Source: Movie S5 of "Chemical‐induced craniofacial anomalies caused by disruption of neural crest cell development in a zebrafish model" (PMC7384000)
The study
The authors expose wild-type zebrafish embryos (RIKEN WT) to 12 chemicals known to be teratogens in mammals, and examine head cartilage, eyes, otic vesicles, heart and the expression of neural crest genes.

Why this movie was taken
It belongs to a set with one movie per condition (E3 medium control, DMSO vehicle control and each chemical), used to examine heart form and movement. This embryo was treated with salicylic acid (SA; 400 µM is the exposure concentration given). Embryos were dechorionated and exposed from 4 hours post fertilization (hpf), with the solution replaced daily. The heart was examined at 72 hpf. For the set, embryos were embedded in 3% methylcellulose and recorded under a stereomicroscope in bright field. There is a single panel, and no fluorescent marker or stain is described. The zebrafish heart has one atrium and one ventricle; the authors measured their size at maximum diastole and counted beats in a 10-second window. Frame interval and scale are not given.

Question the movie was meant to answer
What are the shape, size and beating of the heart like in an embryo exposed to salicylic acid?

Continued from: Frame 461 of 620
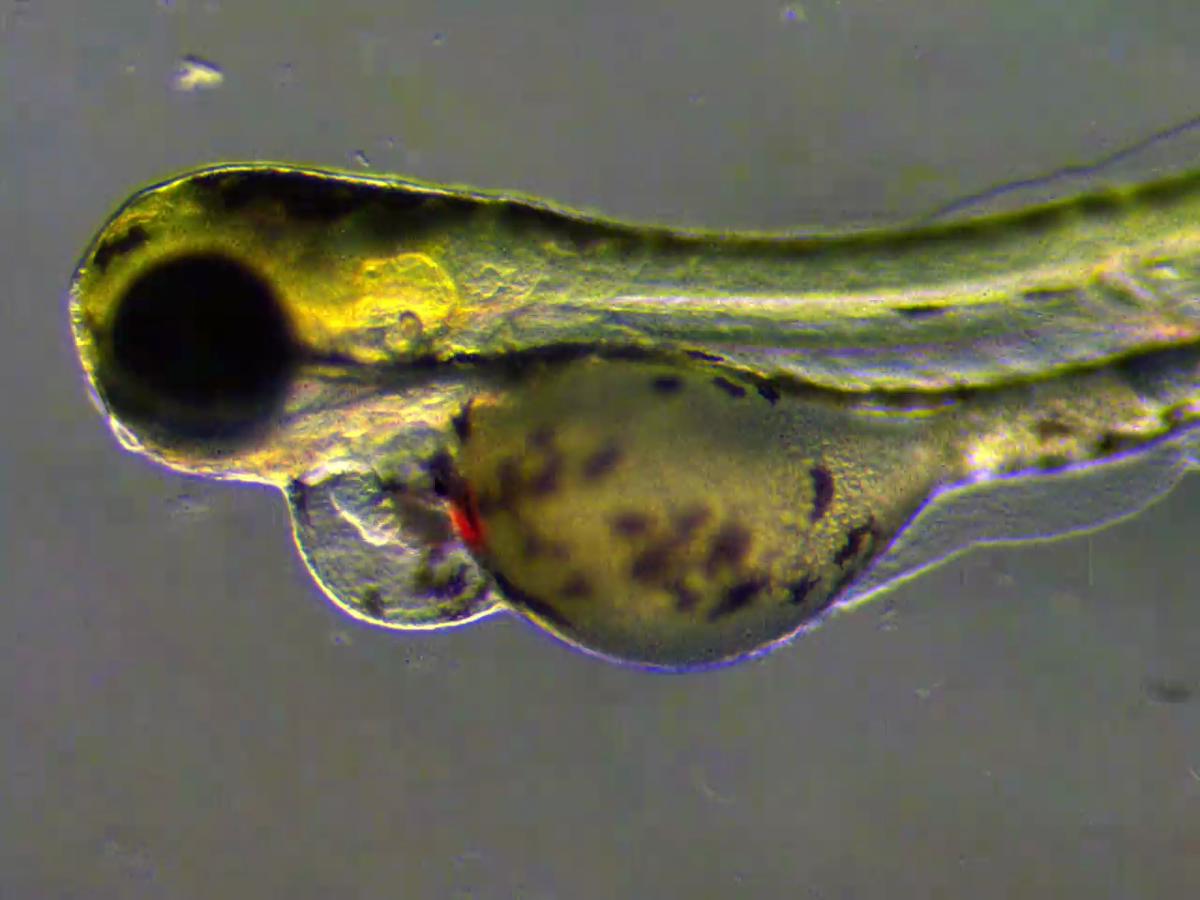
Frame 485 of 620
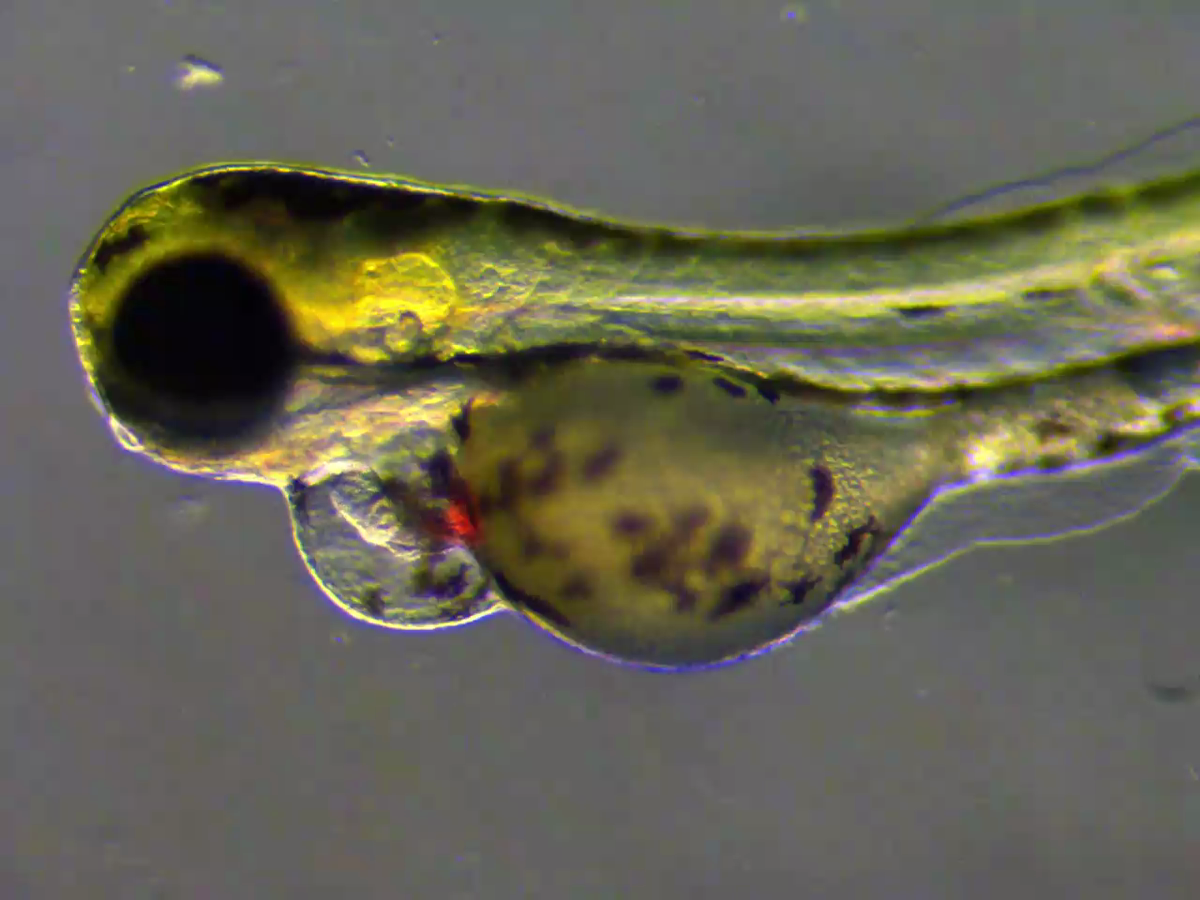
The heart is caught as the atrium begins to contract, about 24 frames into its cycle of roughly 26. The blood pool has just narrowed on its heart side, while a haemoglobin haze still fills the rest of the atrium down to the canal, and the canal end has not moved. The contraction therefore seems to be under way at the inflow and not yet at the canal, as expected if pacemaker cells at the inflow start it.

The interval began with the atrium contracted and its canal end drawn in. The atrium then relaxed and refilled, the ventricle's outer wall moved inward to an arc, and the ventricle rounded into the textured bulge that it still holds. Its relaxed state now leaves it ready to receive blood from the atrium.

The recording refreshes only about every five frames, so neither the speed of the wave nor the delay at the canal can be measured. No red cells are visible crossing into the ventricle, and the oedema is unchanged.

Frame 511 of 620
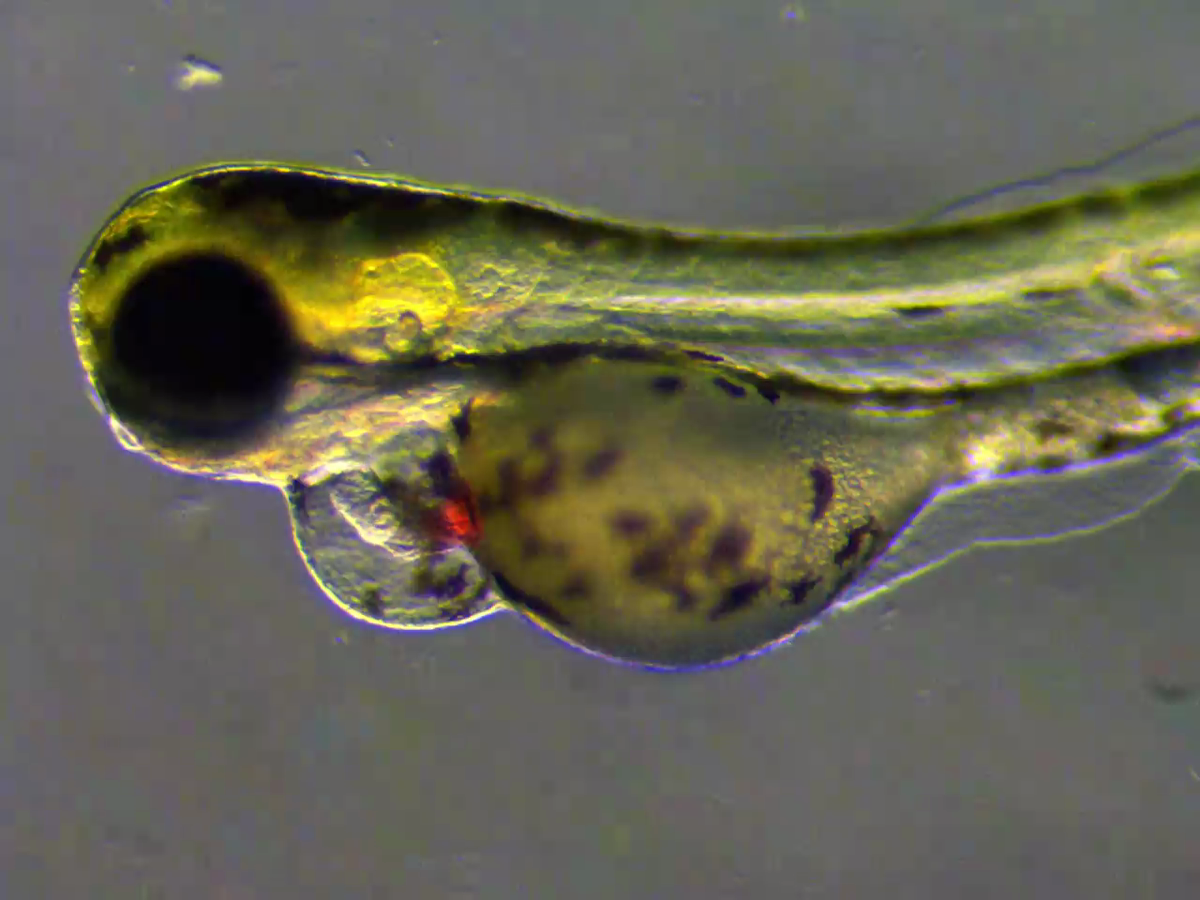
The heart completes one more full beat and is again close to atrial contraction, so the rhythm still holds at about 26 frames. Within two to four frames of the previous frame the emptying that had begun at the inflow spread through the atrium. The fine outline of its wall appeared, its canal end was drawn in, and red cells formed a narrow band along the yolk. The atrium then relaxed and refilled, and the ventricle drew in to an arc and rounded out over the rest of the cycle.

The ventricle looks almost the same in the two end frames, but the blood pool is still at its full width now, whereas it had started to narrow one beat earlier. The atrium has probably not begun to contract in this beat, which places the frame slightly earlier in the cycle. Narrowing of the pool thus varies independently of ventricular shape at this moment, which supports reading it as atrial contraction rather than displacement by the ventricle. The haemoglobin haze reaches toward the ventricle without distinct red cells inside it, and the oedema is unchanged.

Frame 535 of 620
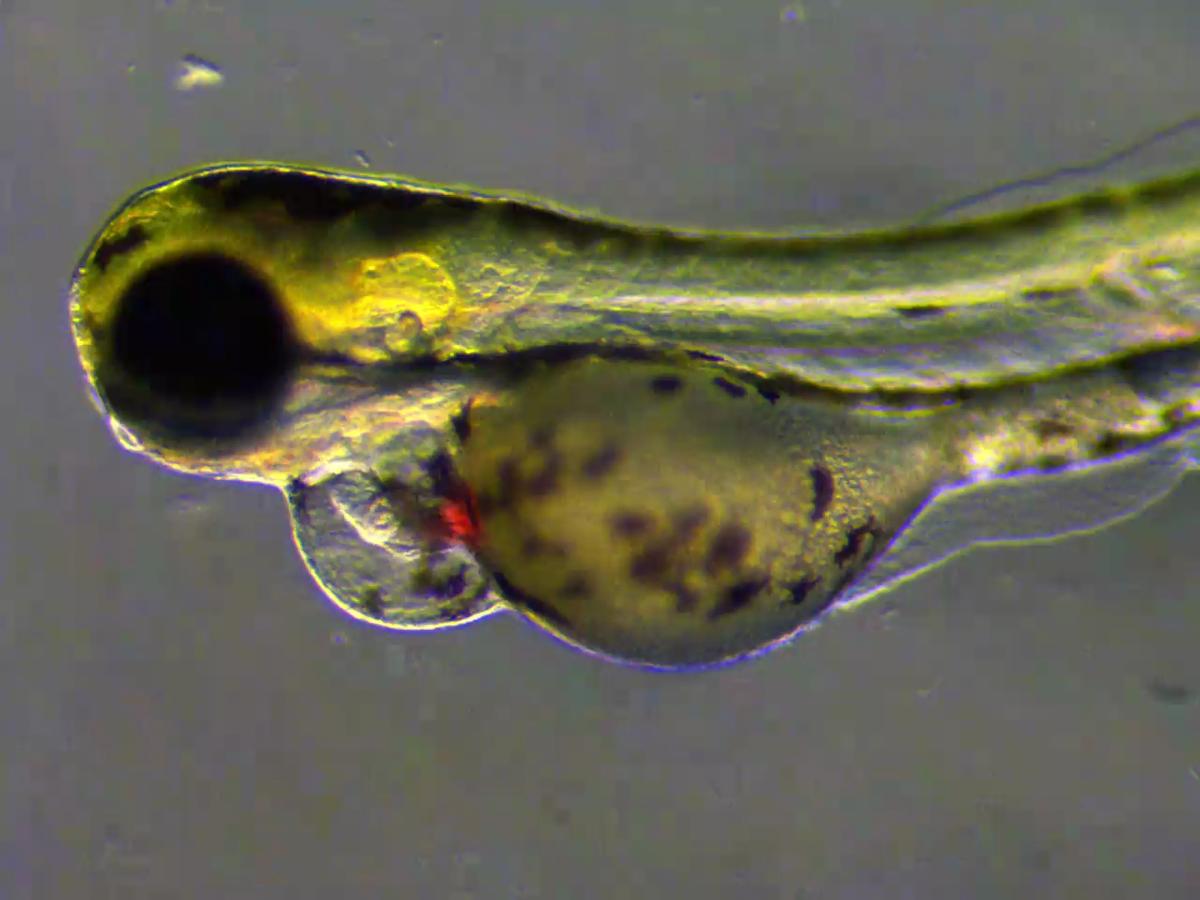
The heart completes most of another beat and is again caught with the atrium full and the ventricle relaxed and rounded. Near frame 515 the atrium contracted: red cells were reduced to a narrow band at the yolk and the canal end was drawn in. Soon afterwards the atrium refilled, with a haemoglobin haze filling the space beside the ventricle, and the ventricle's outer wall drew in to an arc before it rounded gradually.

The pool was still full in the images just before this contraction, so a separate inflow step was not caught in this beat. That is expected occasionally with about five captured images per beat, and it does not weaken the order seen in most earlier beats.

In the current frame the pool is again at full width, as it was in the previous one, which places both frames before the atrium starts to empty. The ventricle changes little over the last few frames, so most of its relaxation is probably finished well before the atrium contracts. Red cells still do not distinctly fill the ventricle, and the oedema is unchanged.

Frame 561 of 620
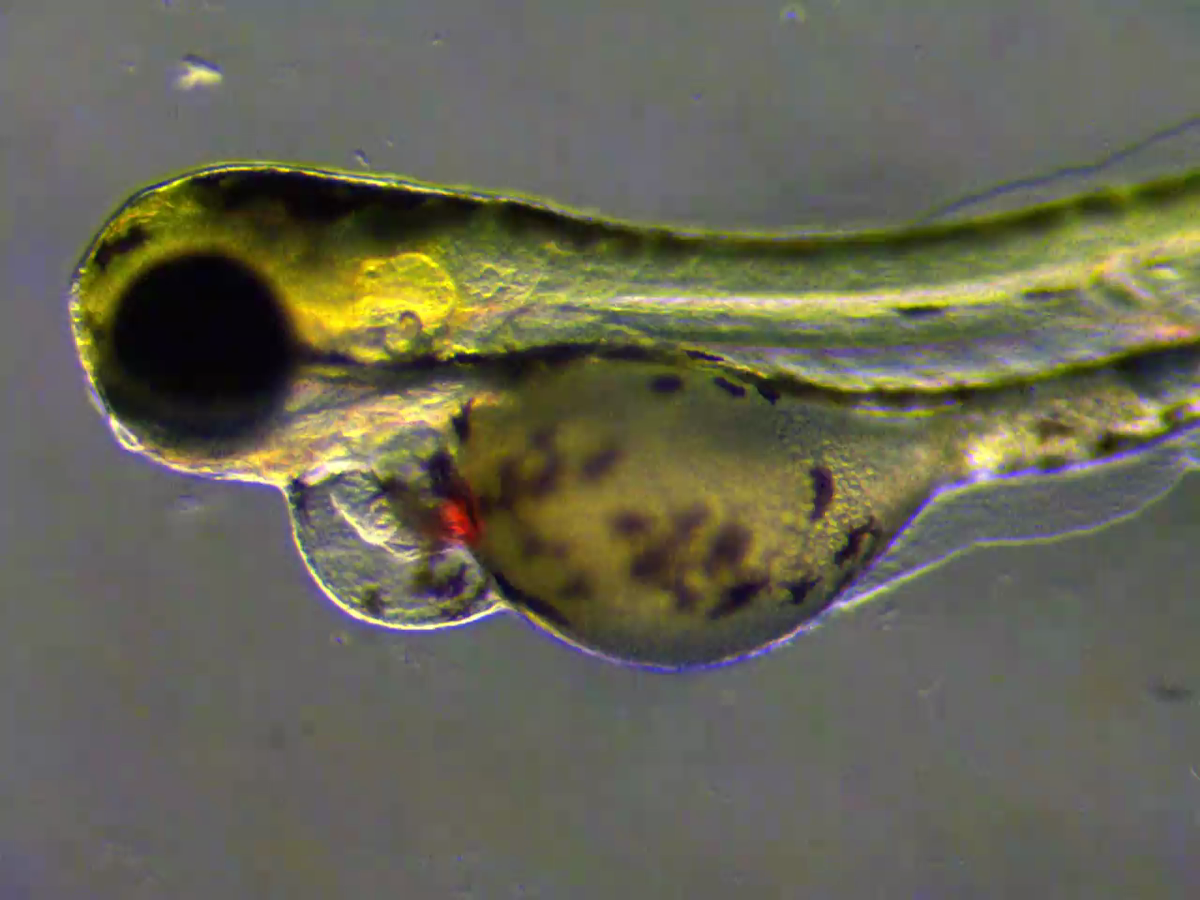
The heart completes one more full beat and returns to a full atrium and a rounded ventricle, so the pacemaker still paces it at about 26 frames per cycle. Soon after the previous frame the pool narrowed at the inflow while the ventricle stayed rounded, and by frame 541 the whole atrium had contracted, with its fine wall outlined and its canal end drawn in. The inflow-first order missing from the last beat is therefore present again.

The atrium then relaxed and refilled from the yolk border, and the ventricle's wall drew in to a slender arc before rounding out. It changes little at the end of the interval.

The heart looks much as it did 26 frames earlier, so each beat probably fills the chambers to a similar extent. A regular, repeatable stroke with atrium and ventricle in sequence argues against arrhythmia or conduction block as the cause of the oedema, but not against weak output or leaky vessels. Red cells still do not distinctly fill the ventricle, and the oedema is unchanged.

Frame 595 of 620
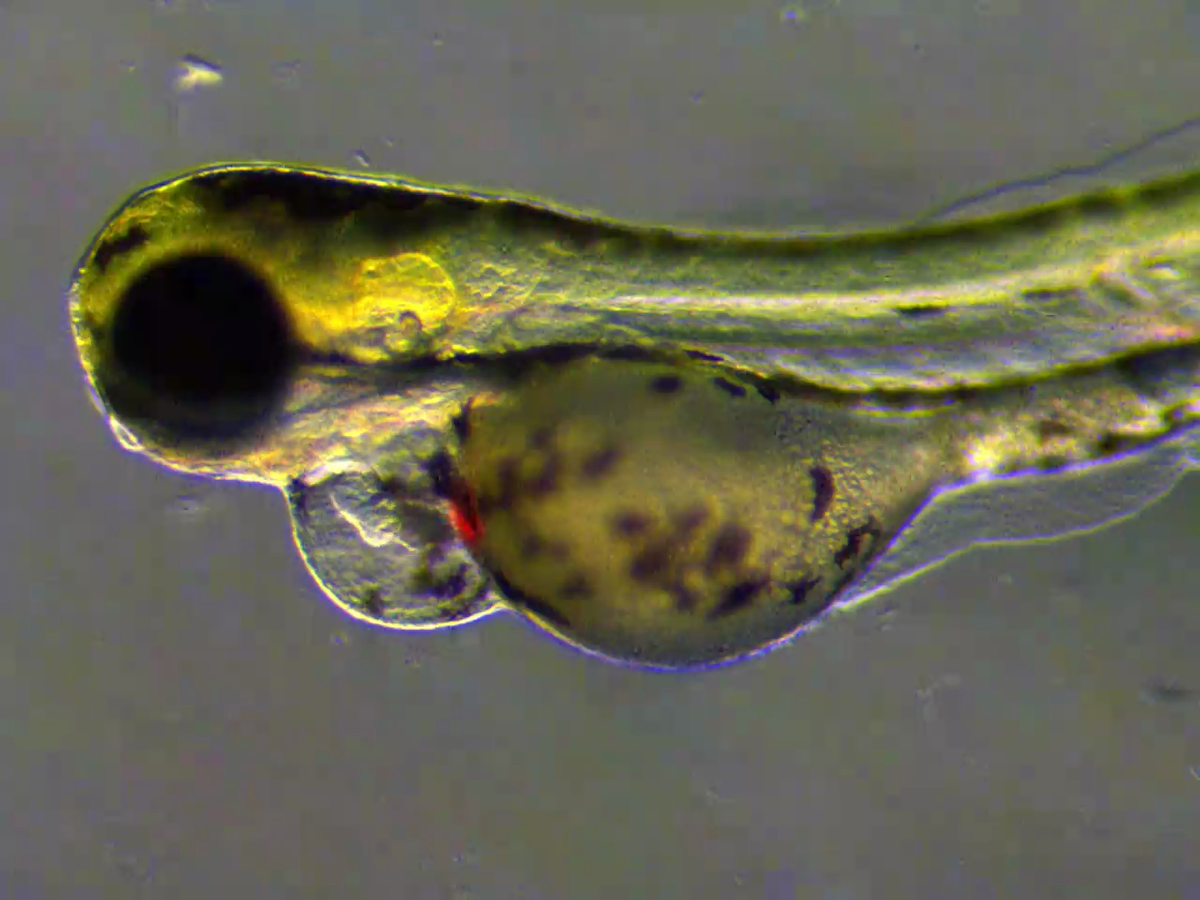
The heart contracts its atrium near frame 567 and again in the current frame, so the pacemaker's cycle length of about 26 to 28 frames still holds. Before each contraction, the pool narrows at the inflow while the canal end is still relaxed. One captured image later the whole atrium is small, its canal end is drawn in, and the ventricle's outer wall bows outward. Between the contractions the atrium refills, and the ventricle draws in to an arc and rounds again.

With the atrium contracted, the space beside the ventricle has lost its haemoglobin haze beneath the fine outline, while red cells form a narrow band along the yolk. Both regions lose red cells in the same beat, so they are probably parts of one blood-filled chamber and its inflow. Where the cells go is not settled. The signal on the yolk side of the border deepens at this moment, which suggests that some return toward the yolk veins, and any forward stream is too thin to see in the ventricle. Rhythm is therefore well supported and output is not, and the oedema persists.

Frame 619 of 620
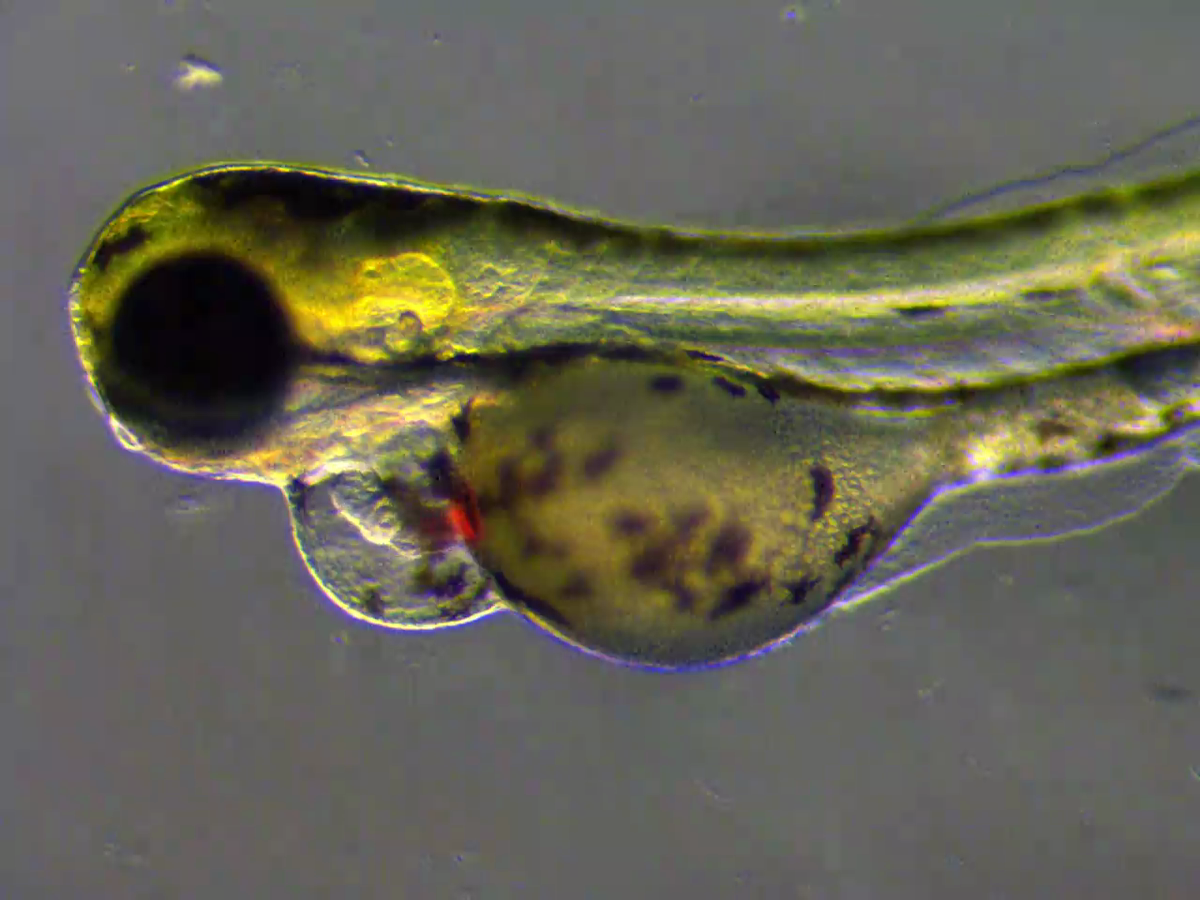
The movie closes as the atrium starts to contract again. After the previous contraction the atrium relaxed and blood refilled the inflow by about frame 601. The ventricle drew in to an arc and then rounded into a textured bulge as it relaxed. In the last few frames the pool has narrowed on its heart side, while a haemoglobin haze still reaches the canal and the canal end is not yet drawn in, so contraction has probably begun at the inflow and not yet crossed the chamber.

A fine line runs from the lower end of the ventricle to the yolk beneath the haze. It is probably the atrial floor, because it is pulled in whenever the atrium contracts. Atrium and ventricle thus lie end to end between yolk and head, which fits the stretched, poorly looped heart suspected at the start.

Across the movie, rhythm and chamber order are steady, but red cells never distinctly fill the ventricle and the oedema persists. Weak forward flow, perhaps with blood returning to the inflow, is therefore plausible but unproven, and linking it to salicylic acid requires groups of treated and control embryos.

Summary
Venous blood from the yolk fills the atrium, which should push it through the atrioventricular canal into the ventricle; pacemaker cells at the inflow time each beat. In this embryo the two chambers alternate throughout. With the atrium full, the blood pool at the yolk border is broad (frames 261, 535). The pool narrows first at the inflow (485, 619); by the next captured image the whole atrium is small and its canal end is drawn in (1, 143, 221, 595). The ventricle's outer wall bows slightly outward then, so the kinked form is most likely atrial contraction filling the ventricle. The wall next draws in to an arc (261, 285), probably ventricular contraction, and rounds again as it relaxes (535, 561). From frame 35 on, 22 atrial contractions recur every 26.6 frames on average with no dropped beat, and the pool is narrow for about a quarter of each cycle. The longer first interval reflects a held image, not a pause. The pericardium stays swollen and its wall barely moves.

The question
The movie answers partly. The pericardium is swollen in all frames, bulging roughly three times as deep as in the E3 and DMSO control movies, where the jaw also protrudes further. The chambers lie end to end between yolk and head (619), which suggests a stretched, incompletely looped heart, although chamber borders are uncertain. The heart beats regularly, atrium before ventricle. Its cycle of 26.6 frames compares with about 21 in the DMSO embryo and about 19 in the E3 embryo; if all were recorded at the same rate, this heart is slower by roughly a fifth to a third. Without a time or size scale, neither beats per minute nor chamber dimensions can be given. In both controls a pulse of red cells visibly enters the ventricle as the atrium empties, whereas here none is distinct. With one embryo per condition, these differences fit an effect of salicylic acid but do not prove it.

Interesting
First, red cells leave the atrium at each beat yet never distinctly fill the ventricle, unlike in the controls. Weak forward transfer, sparse red cells or a hidden lumen could explain this. The pattern is clear but its cause is not. High-speed imaging of fluorescent red cells, with endothelium labelled to show the canal, would separate these.

Second, as the heart side of the pool clears, the haemoglobin signal deepens on its yolk side, in all 22 beats measured. The atrium may push blood back toward the yolk veins, though a pool squeezed sideways would look similar. Confidence is moderate; tracking single red cells in the yolk veins would test it.

Third, blood clears from the inflow before the rest of the atrium in 19 of 22 beats, and slightly earlier on the side nearer the head. This fits a contraction wave travelling from inflow to canal. Confidence is moderate, because the recording refreshes only about every five frames; atrial calcium imaging at higher speed would measure the wave and the delay at the canal.

